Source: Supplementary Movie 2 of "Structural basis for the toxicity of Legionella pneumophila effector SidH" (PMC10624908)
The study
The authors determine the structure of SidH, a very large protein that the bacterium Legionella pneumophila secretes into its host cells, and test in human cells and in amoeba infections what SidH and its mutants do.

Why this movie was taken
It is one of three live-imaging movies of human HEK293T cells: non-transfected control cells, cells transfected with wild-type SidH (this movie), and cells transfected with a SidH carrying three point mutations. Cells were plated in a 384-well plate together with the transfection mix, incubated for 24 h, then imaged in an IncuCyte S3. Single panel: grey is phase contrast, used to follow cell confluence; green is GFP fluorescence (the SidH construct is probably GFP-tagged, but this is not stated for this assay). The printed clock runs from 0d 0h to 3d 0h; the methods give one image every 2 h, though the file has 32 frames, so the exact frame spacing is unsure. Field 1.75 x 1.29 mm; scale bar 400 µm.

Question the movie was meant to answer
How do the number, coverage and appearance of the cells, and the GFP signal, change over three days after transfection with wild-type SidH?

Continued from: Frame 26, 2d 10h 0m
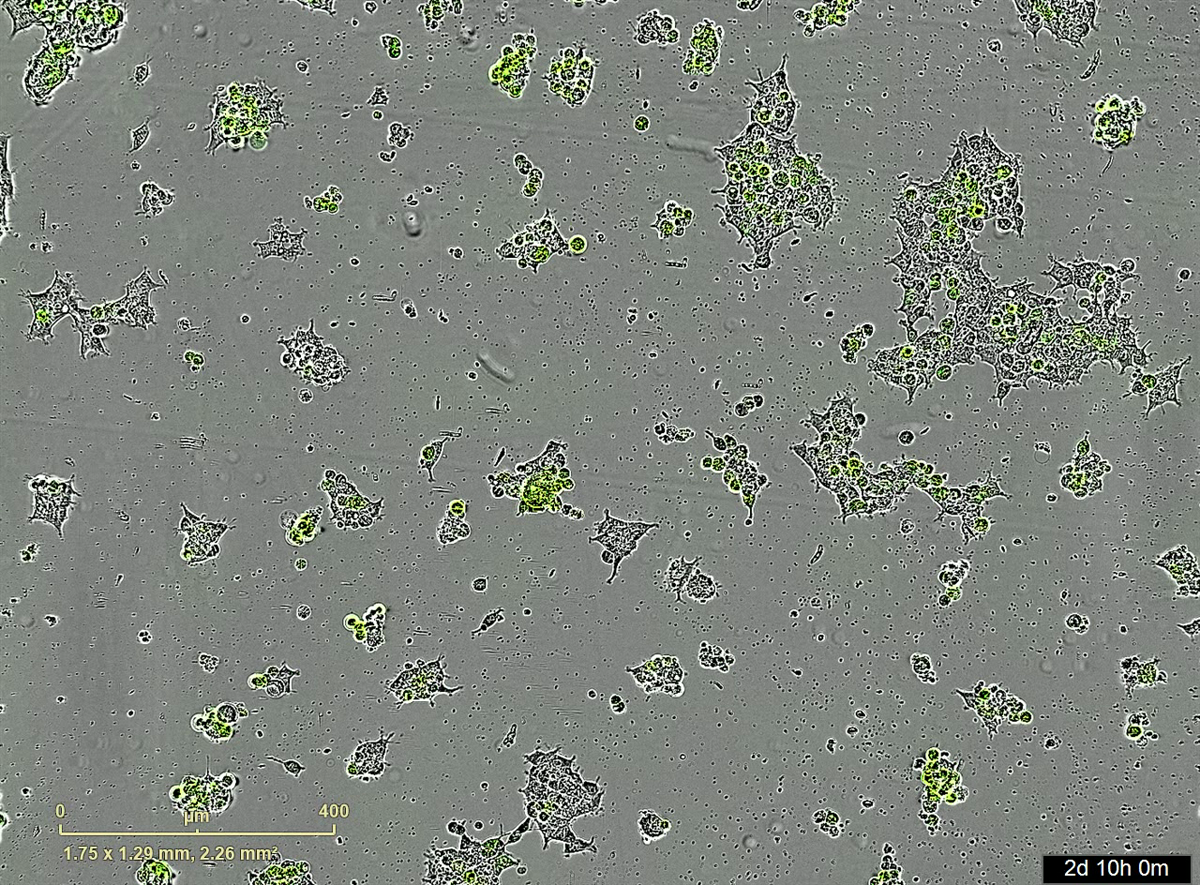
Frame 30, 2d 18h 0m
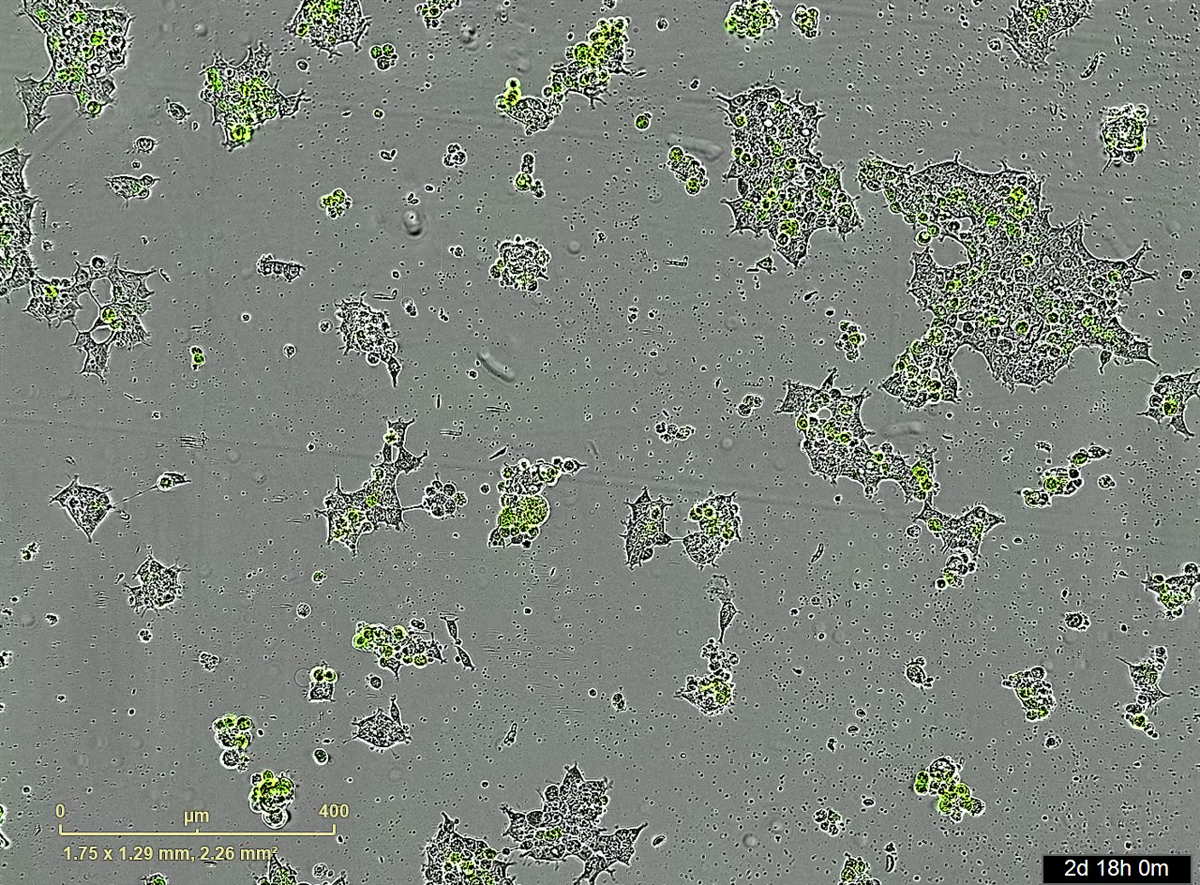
The dim, flat cells are still consolidating their islands at 66 h, though the wider population remains sparse. The large island's right arm contracts at 2d 12h into a rounded clump that hangs on by a narrow contact at most, re-spreads by 2d 14h, and is broadly absorbed by 2d 16h; by 2d 18h the sheet has filled the bay between its arms. Total cover has grown from about 18% to 21% of the plate since 2d 10h, which joining alone cannot give, so spreading and probably division contribute. The sheet's lower-left arm, rich in round GFP-positive cells, hangs on by a narrow neck at 2d 16h and stays attached.

Rounding remains reversible in some expressing groups. The positive cluster to the right of the island below spreads spiky processes by 2d 12h, then stretches into a chain. The compact positive clump near the field's centre instead stays a tight mass while dim neighbours extend and retract beside it. This spread of outcomes suggests differences in SidH dose or timing, but GFP cannot establish either.

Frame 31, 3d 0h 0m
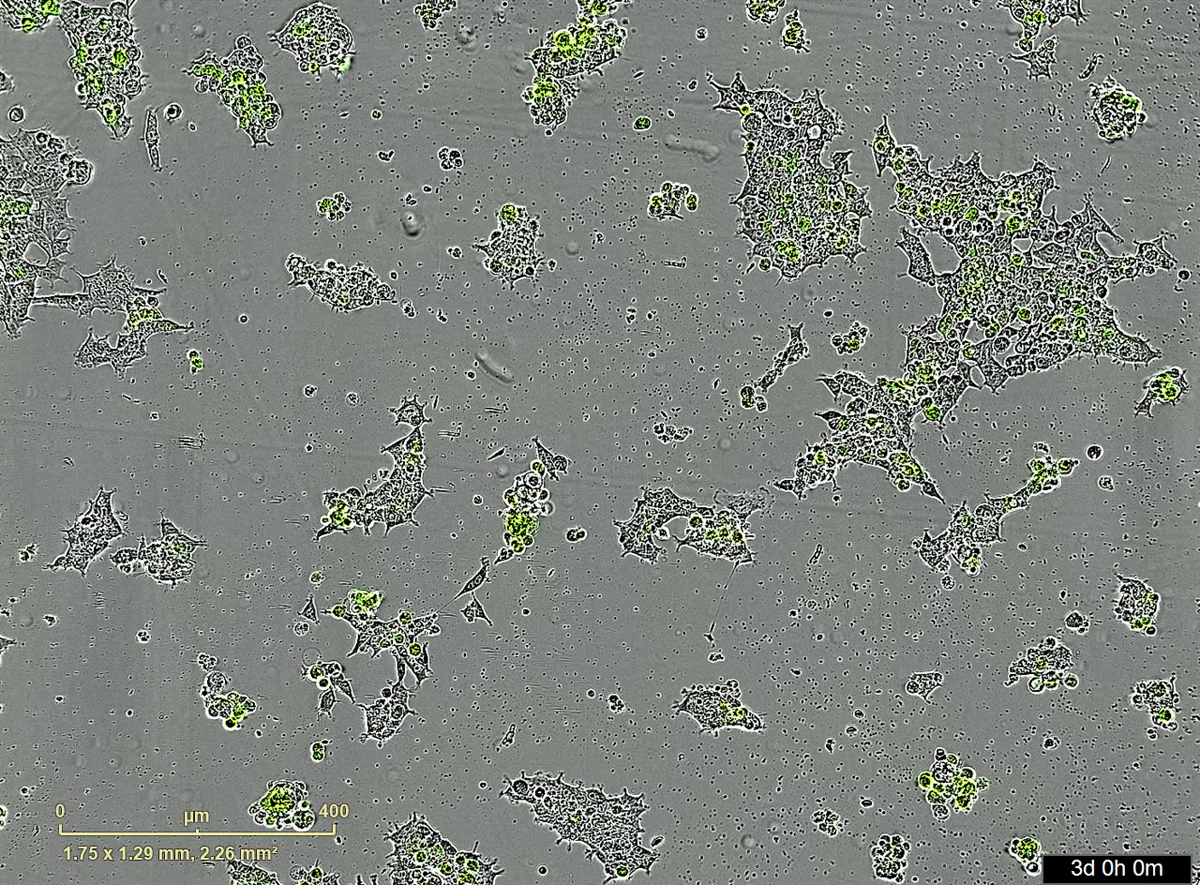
The dim, spread cells and the GFP-positive cells among them are still rearranging at 72 h, and islands still grow largely by merging. The large island's lower-left arm, rich in positive cells, has become a broad bridge to the island below. That island has let go of its lower group, which now extends a chain to the positive cluster on its right. The large sheet itself is loosening: its left bay widens and new gaps open inside, probably as crawling cells pull it apart.

GFP persists, so positive cells have not all been lost. Many stay round, and the group of spheres near the lower right remains unspread, while others sit within stretched, attached chains. Reporter presence alone therefore does not predict a cell's shape.

Cover has risen to roughly 20-23% over three days, probably with some division. Non-transfected cells that started equally sparse are confluent by now, and cells given the triple mutant cover about 86%. Low starting density and transfection alone are therefore unlikely to explain the sparse growth; wild-type SidH probably limits proliferation, survival or spreading. Since dim cells fill so little of the plate, many of them may carry SidH below visible GFP.

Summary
HEK293T cells transfected with wild-type SidH stayed sparse but active for three days. Their growth reflects attachment, crawling, cell–cell joining and probably division, any of which SidH could impair. At 0d 0h they were mostly single cells and tiny islands, covering about 6-7% of the plate. By 0d 12h, spread clusters had formed and a minority of cells showed distinct GFP. From 0d 14h to 1d 14h, GFP appeared in more cells while islands opened, split and refused, as islands also do in the non-transfected control. Some positive cells and groups rounded and then re-spread, so rounding was not always terminal. From 1d 16h to 3d 0h, large mosaic islands grew, with round positive cells among flat, dim ones, and the biggest bridged to the island below. Smaller positive clumps often stayed rounded. Flat, dim cells seem to have done most of the spreading; they may carry less SidH, but GFP cannot show that they carry none. How SidH acts inside the cell is not visible here.

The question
Cover rises from about 6-7% (0d 0h) through 13% (1d 6h) and 16% (2d 2h) to roughly 20-23% (3d 0h), with most of the plate still bare. Non-transfected cells from the same starting cover reach about 28%, 71% and 99% at the last three times, and cells with the triple mutant, starting at about 8%, reach 21%, 45% and 86%. The deficit therefore goes with wild-type SidH, not with low seeding or, probably, transfection itself, although each movie is one field. Cell number clearly rises within the largest islands, probably by division as well as merging, but cannot be counted. Cells change from scattered singles (0d 0h) to multicellular islands and rounded clumps (1d 14h, 2d 10h, 3d 0h). GFP is unreadable at first because of background and distinct in a minority by 0d 12h. Its area roughly doubles between 0d 18h and 2d 8h, then levels off at about a tenth of the cell-covered area, with no clear change in displayed brightness.

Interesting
First, several small, isolated GFP-positive clusters barely change between 2d 10h and 3d 0h, while mixed islands enlarge. Expressing cells may be arrested rather than rapidly killed. Confidence is moderate to low, because arrest, balanced division and death, and lack of neighbours look alike. Single-cell tracking with EdU and a death dye would separate them.

Second, positive cells are often round here, whereas by eye most mutant-expressing cells lie flat within sheets (1d 14h, 2d 2h, 2d 14h), which ties rounding to working SidH with moderate confidence. Yet rounding is sometimes reversed: a positive cell spreads after 0d 12h, and an island re-spreads after 1d 10h. Adhesion may weaken without lasting damage, or dim neighbours may rescue the group; confidence in that cause is low. Mixing sorted GFP-high and untransfected cells, with labelled actin and focal adhesions, would test it.

Third, small particles on the bare plate become denser, from about 1,300 per square millimetre at 1d 6h to about 2,100 at 2d 10h, while they thin out on the shrinking bare areas of the control and mutant wells. Confidence in the rise is high. They could be fragments of dying cells, which fits a slow toll of deaths, or settling precipitate that fewer crawling cells clear away; confidence in either is low. Annexin V and membrane-dye staining, plus cell-free wells containing the transfection mix, would tell.

